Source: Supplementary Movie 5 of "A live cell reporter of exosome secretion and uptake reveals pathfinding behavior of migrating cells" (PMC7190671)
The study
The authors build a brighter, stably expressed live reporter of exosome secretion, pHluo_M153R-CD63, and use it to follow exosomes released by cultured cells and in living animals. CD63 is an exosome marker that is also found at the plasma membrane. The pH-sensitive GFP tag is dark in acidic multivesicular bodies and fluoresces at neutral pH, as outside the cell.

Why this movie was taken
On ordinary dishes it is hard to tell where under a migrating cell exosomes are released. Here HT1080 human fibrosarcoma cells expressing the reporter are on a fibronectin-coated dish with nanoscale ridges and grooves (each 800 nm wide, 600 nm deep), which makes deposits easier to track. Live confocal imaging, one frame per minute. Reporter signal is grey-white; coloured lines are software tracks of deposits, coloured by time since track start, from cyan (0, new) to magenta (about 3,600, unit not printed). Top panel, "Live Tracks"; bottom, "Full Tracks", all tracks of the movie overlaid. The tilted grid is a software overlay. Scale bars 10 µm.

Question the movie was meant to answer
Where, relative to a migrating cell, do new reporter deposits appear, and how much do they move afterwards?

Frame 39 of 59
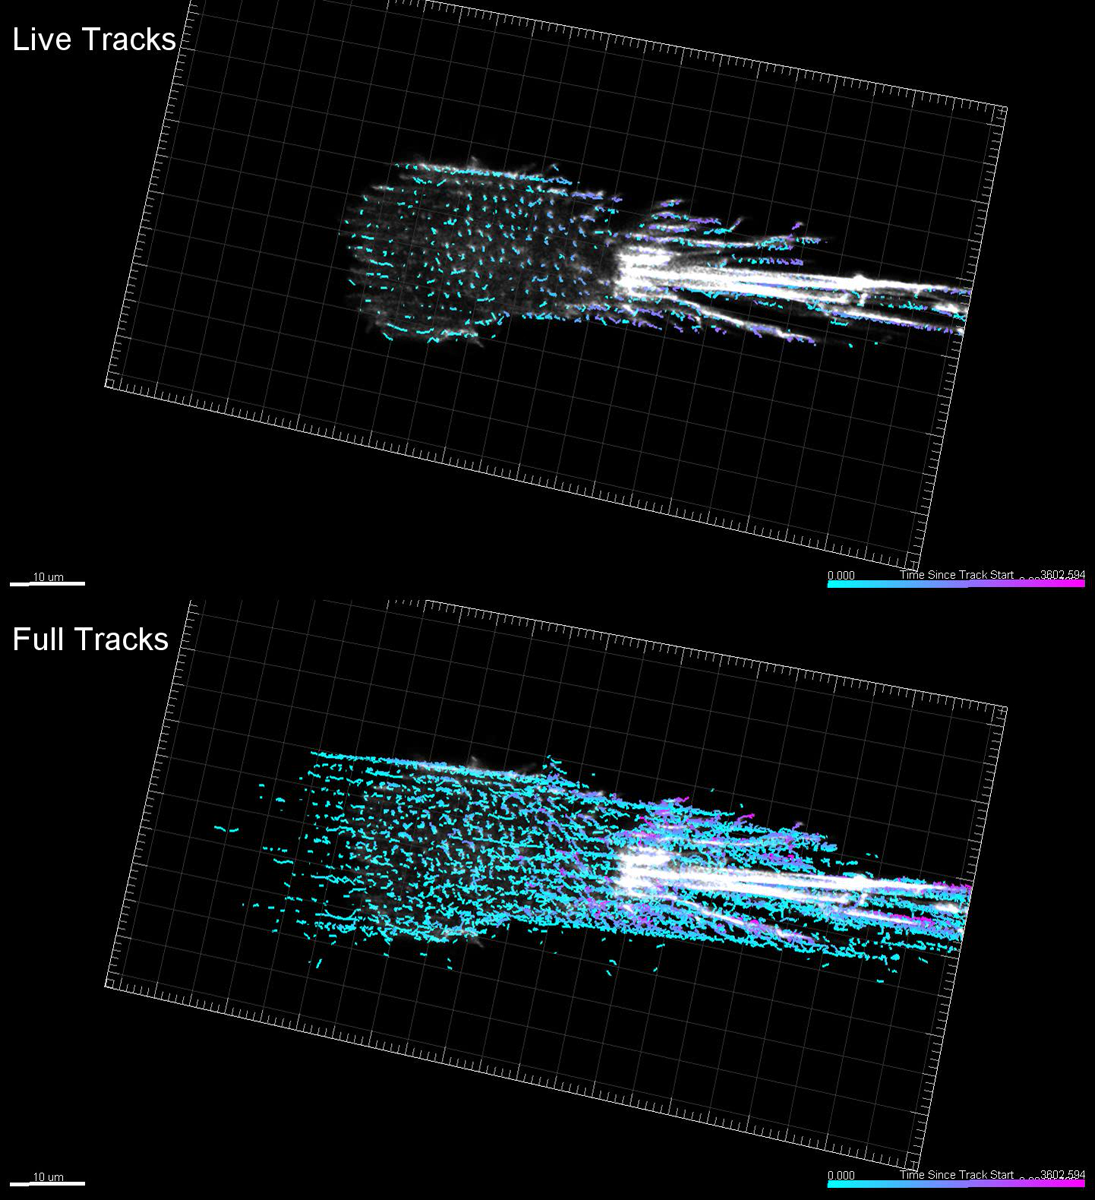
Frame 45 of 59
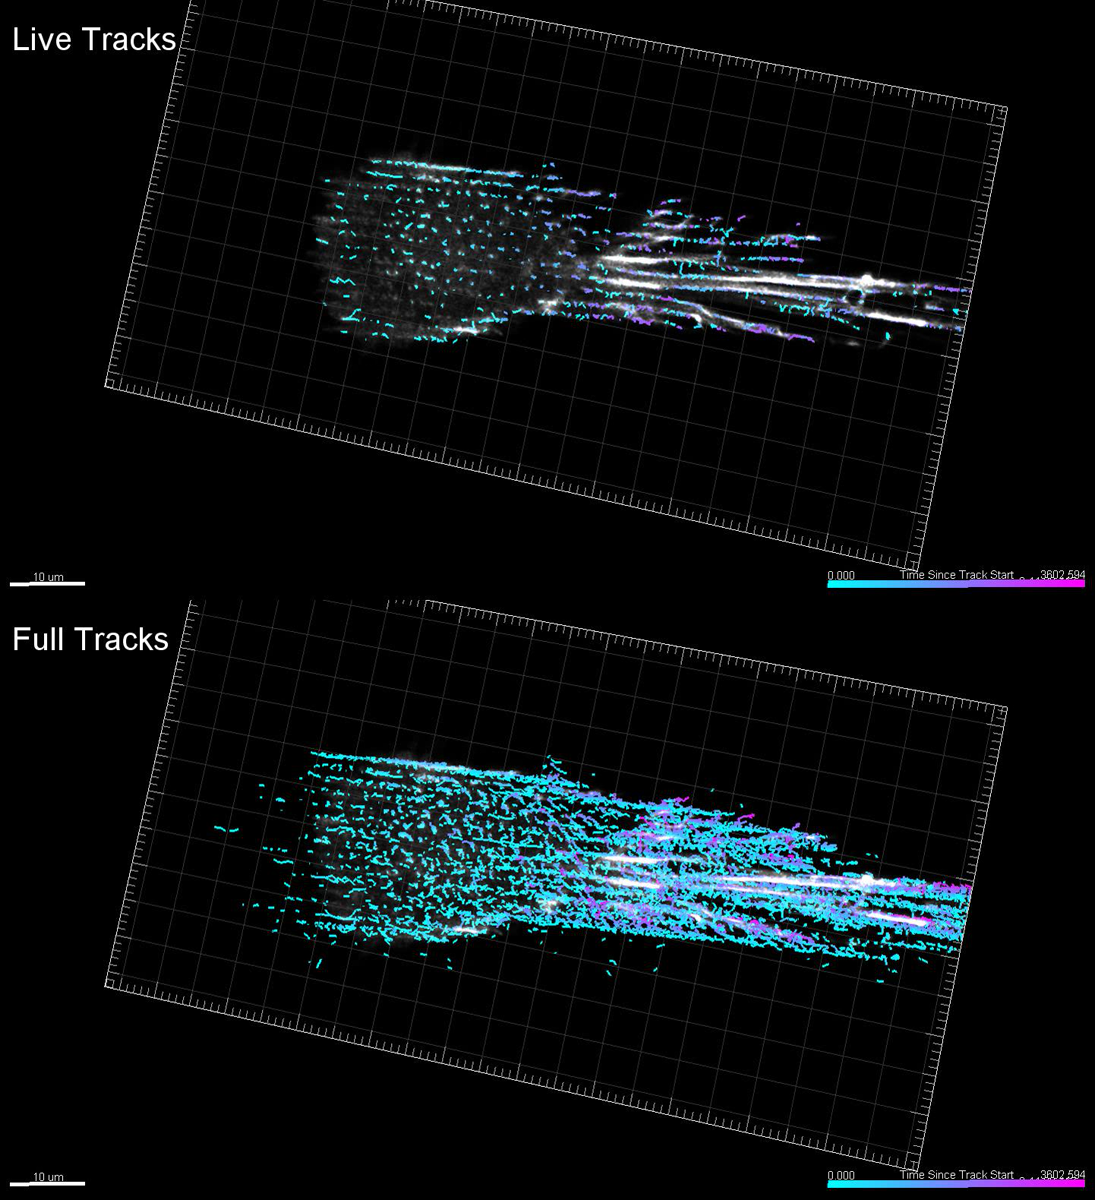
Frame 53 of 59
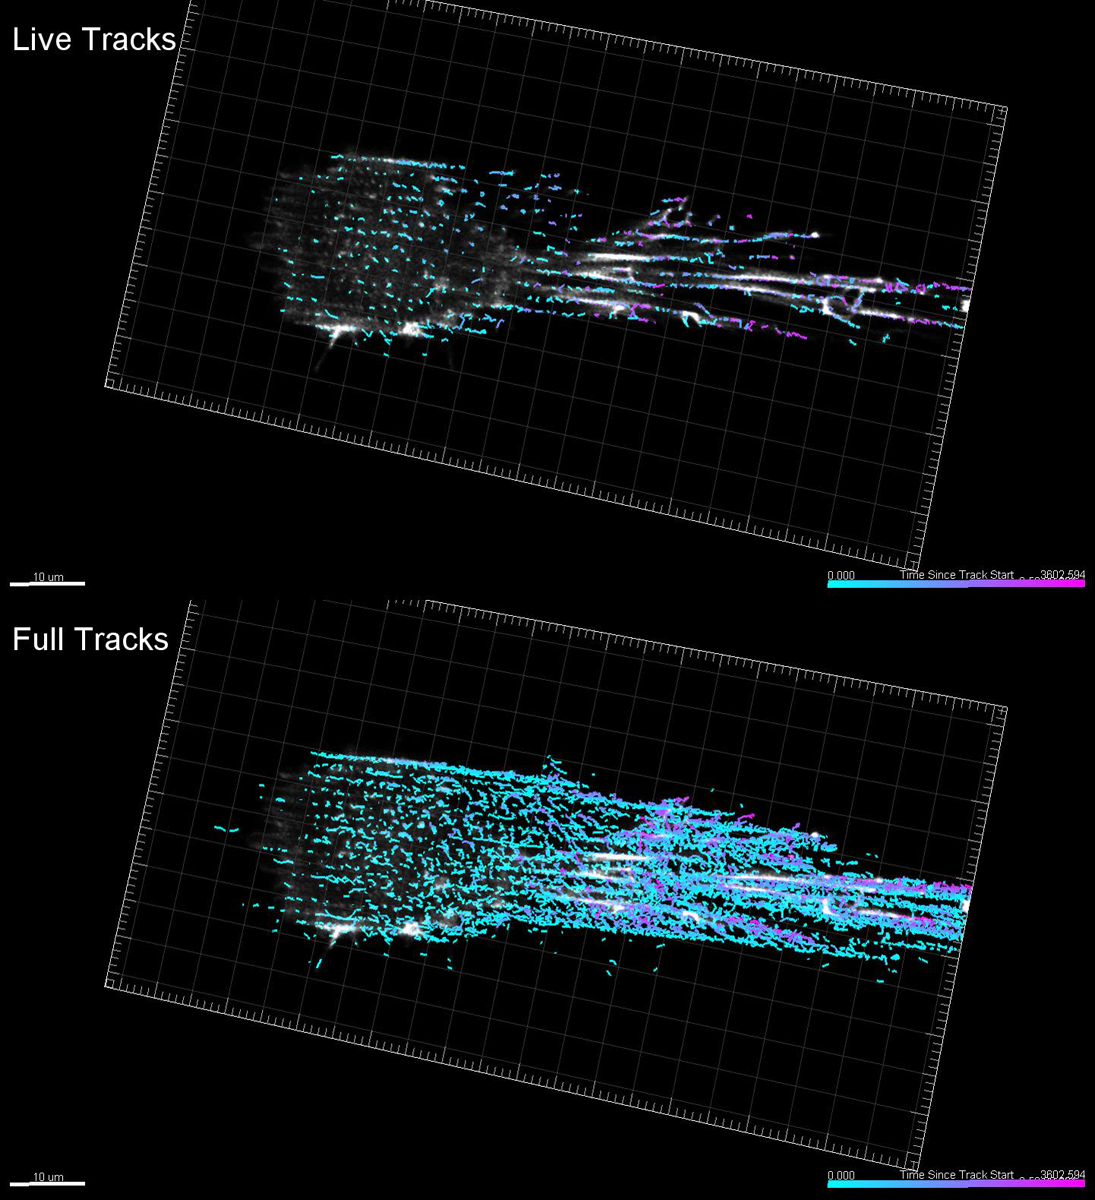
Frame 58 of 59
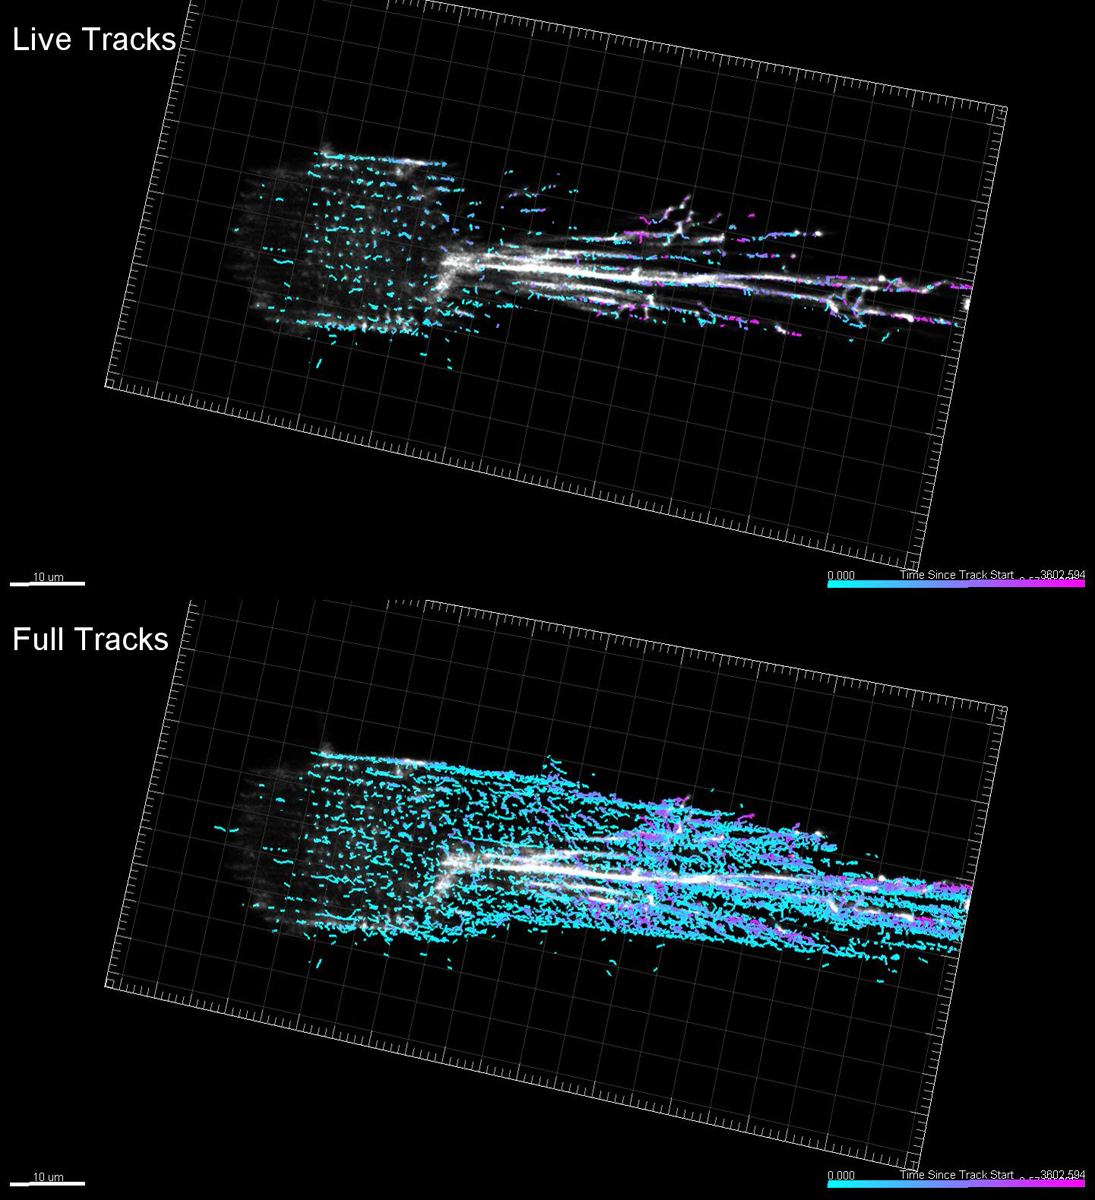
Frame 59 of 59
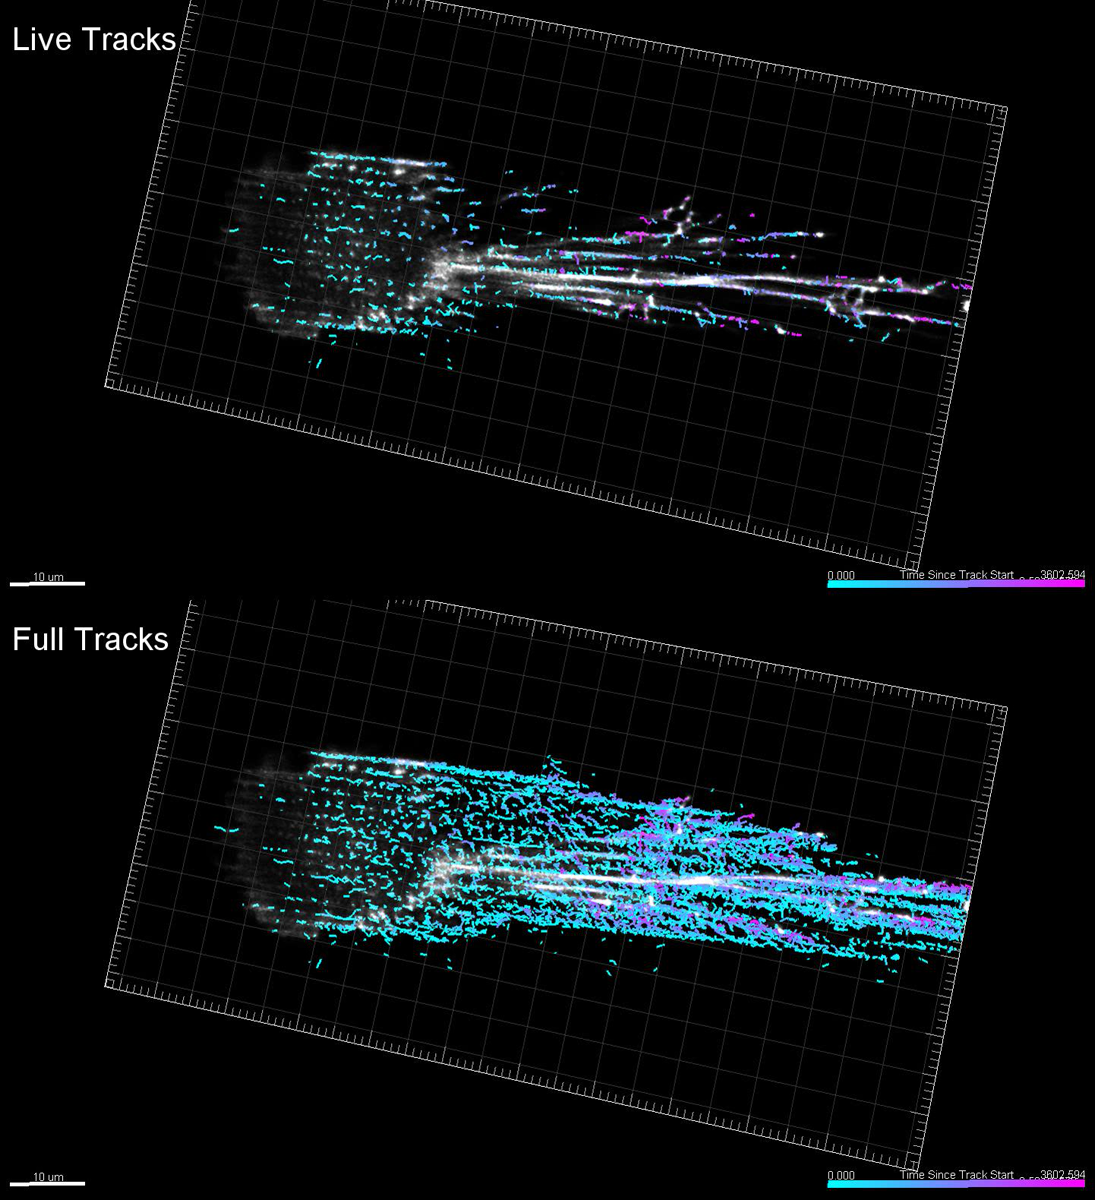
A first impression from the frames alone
Dim tail threads light up within about 3 min as the rear surges, then begin to dim. Seen: threads that are dim at frames 54-55 become bright strands by 57-58 while the rear moves forward, then dim at 59. A similar tail flare and loss occurs at frames 15-22. Inference: contraction may push or fold CD63-rich membrane into the fibres. A burst of multivesicular body fusion at the rear, or a change in local pH or focus, could look the same. Gathering should conserve integrated signal, whereas fusion should add signal, so the two can be separated.

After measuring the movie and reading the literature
Retracting cell tail brightens, probably by bunching membrane
As the back of a crawling cancer cell pulled in, its tail briefly lit up with the exosome reporter; one comparable event with a second membrane colour suggests membrane bunching, but new exosome release was not ruled out.

The tests that would decide the cause, z-integrated signal and a membrane marker on the grooved dish, cannot be run on this video. The available substitute went against simple transfer of membrane from body to tail: total displayed signal in Movie 5 rises 46% from frame 55 to 58 without matching body loss. One optical section need not conserve signal, so the cause stays open.

The flare itself is seen. In 2 of 2 intervals examined, in 1 cell, the tail brightens. At frames 54-58 the first 23 um or so behind the rear gains 1.9-fold with track pixels masked and 1.4-fold without, then falls at frame 59, the last frame. At frames 15-25 the tail rises 1.7-fold by 17, drops to about a quarter by 22 and recovers 2.8-fold by 25. Display rescaling is excluded for the overlay and dark areas, and the leading body does not fluctuate with the tail.

The threads do not simply light up in place. One fades as another appears about 3 um away, and five peaks become three. Threads converge.

Movie 1 carries a general membrane marker, on a flat dish. In the one retraction followed there, a tail lobe collapses into a bright spot. After allowing for global brightening, peak reporter rises about 1.2 to 1.3-fold and peak marker about 2.1-fold, while the tail's share of neither colour increases (computed). That fits bunching. But reporter relative to marker in the tail rises about 37%, and material can leave the window, so some fusion is not excluded.

A change in tail height is an inference from the dark gap behind the rear margin at frames 20-22 and the return of largely the same strand pattern. Tail sharpness rose rather than fell as the tail dimmed, and tail segments were poorly synchronised; neither favours a uniform shift.

The paper notes bright retraction fibres and rear accumulation, presumed to come from ongoing secretion, and says rear secretion cannot be judged. Figure 5a shows the tail varying at 10-minute steps without comment. The nearest earlier paper, from the same lab, labels rear fluorescence near retracting fibres; caveolae studies already describe membrane collecting at a retracting rear.

The observation is real but partly overstated. Bunching is the best reading at about 65%, resting on one two-colour event and one merging bundle; fusion as the main cause is about 15%. For these two cells, a bright tail alone is not evidence of secretion.

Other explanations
1. Burst of multivesicular body fusion at the rear (about 15%). For: Movie 5 total rises; green relative to marker rises about 37% in the Movie 1 event; the authors presume ongoing secretion. Against: in that event the membrane marker peak rises more than the reporter peak, with no rise in tail share; in Movie 5 strands merge. Not excluded.
2. Tail height or section change alone (about 14%), possibly contributing to rival 1 or the best explanation. For: gap and return of the strand pattern, frames 18-25. Against: strands visibly converge at 56-58; sharpness rises when the tail dims; weak synchrony along the tail. No z-stack.
3. Stage-wide focus, lamp or display change (about 3%). Against in Movie 5: tail changes uncorrelated with the leading body (r = 0.00), overlay and dark areas constant. Note that Movie 1 does have global brightness drift (static deposits 316 to 395 over frames 60-78).
4. Local pH change (about 3%). Movie 6: most of the ten strongest local rises appear in pHluorin and mScarlet together, with exceptions (57 vs 21); not all are rear threads, so weak evidence.
5. Overlay masking: real for fold size (x1.4 to x2.2), not for sign.

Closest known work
Nearest opened: PMC4435734 (passages): same lab, HT1080 with pHLuorin-CD63; fluorescence at the back at attachment sites, and rear fluorescence near retracting fibres labelled in Fig. 6c legend. Different: no integrated-signal or membrane-marker test of a flare found in the passages. PMC7190671 (source, passages): same cell and movie; bright retraction fibres and rear accumulation, no time course. PMC6863396 (passages): low rear membrane tension, caveolae as reservoir collecting accumulating membrane; same principle, other markers, 3D matrix and durotaxis. PMC11509677 (passages): rear retraction promotes caveolae accumulation at the trailing edge; other marker and cell. PMC9950420, PMC10120322 (search abstracts only, not opened): tetraspanins in retraction fibres and migrasomes.
What is left as new: only the minute-scale time course of rise and loss in this one tail, and the two-colour reading of one event in Movie 1.

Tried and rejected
Bottom-panel fixed mask: almost no track-free pixels, discarded. First sharpness measure faulty (constant 1.0), replaced by one that responds to added blur; it also responds to strand sparsity, so its rise when the tail dims is ambiguous. Automatic rear tracking jumps by up to 18 um and is clipped early, so its correlation with tail change (-0.48 at lag 0) is reported but not used. Body-plus-tail conservation in Movie 5 came out against simple transfer, not decisive in one section. Movie 6 whole-region totals mainly decline, faster in mScarlet, consistent with bleaching. My first report gave Movie 1 peak rises without correcting for global brightening; corrected here.

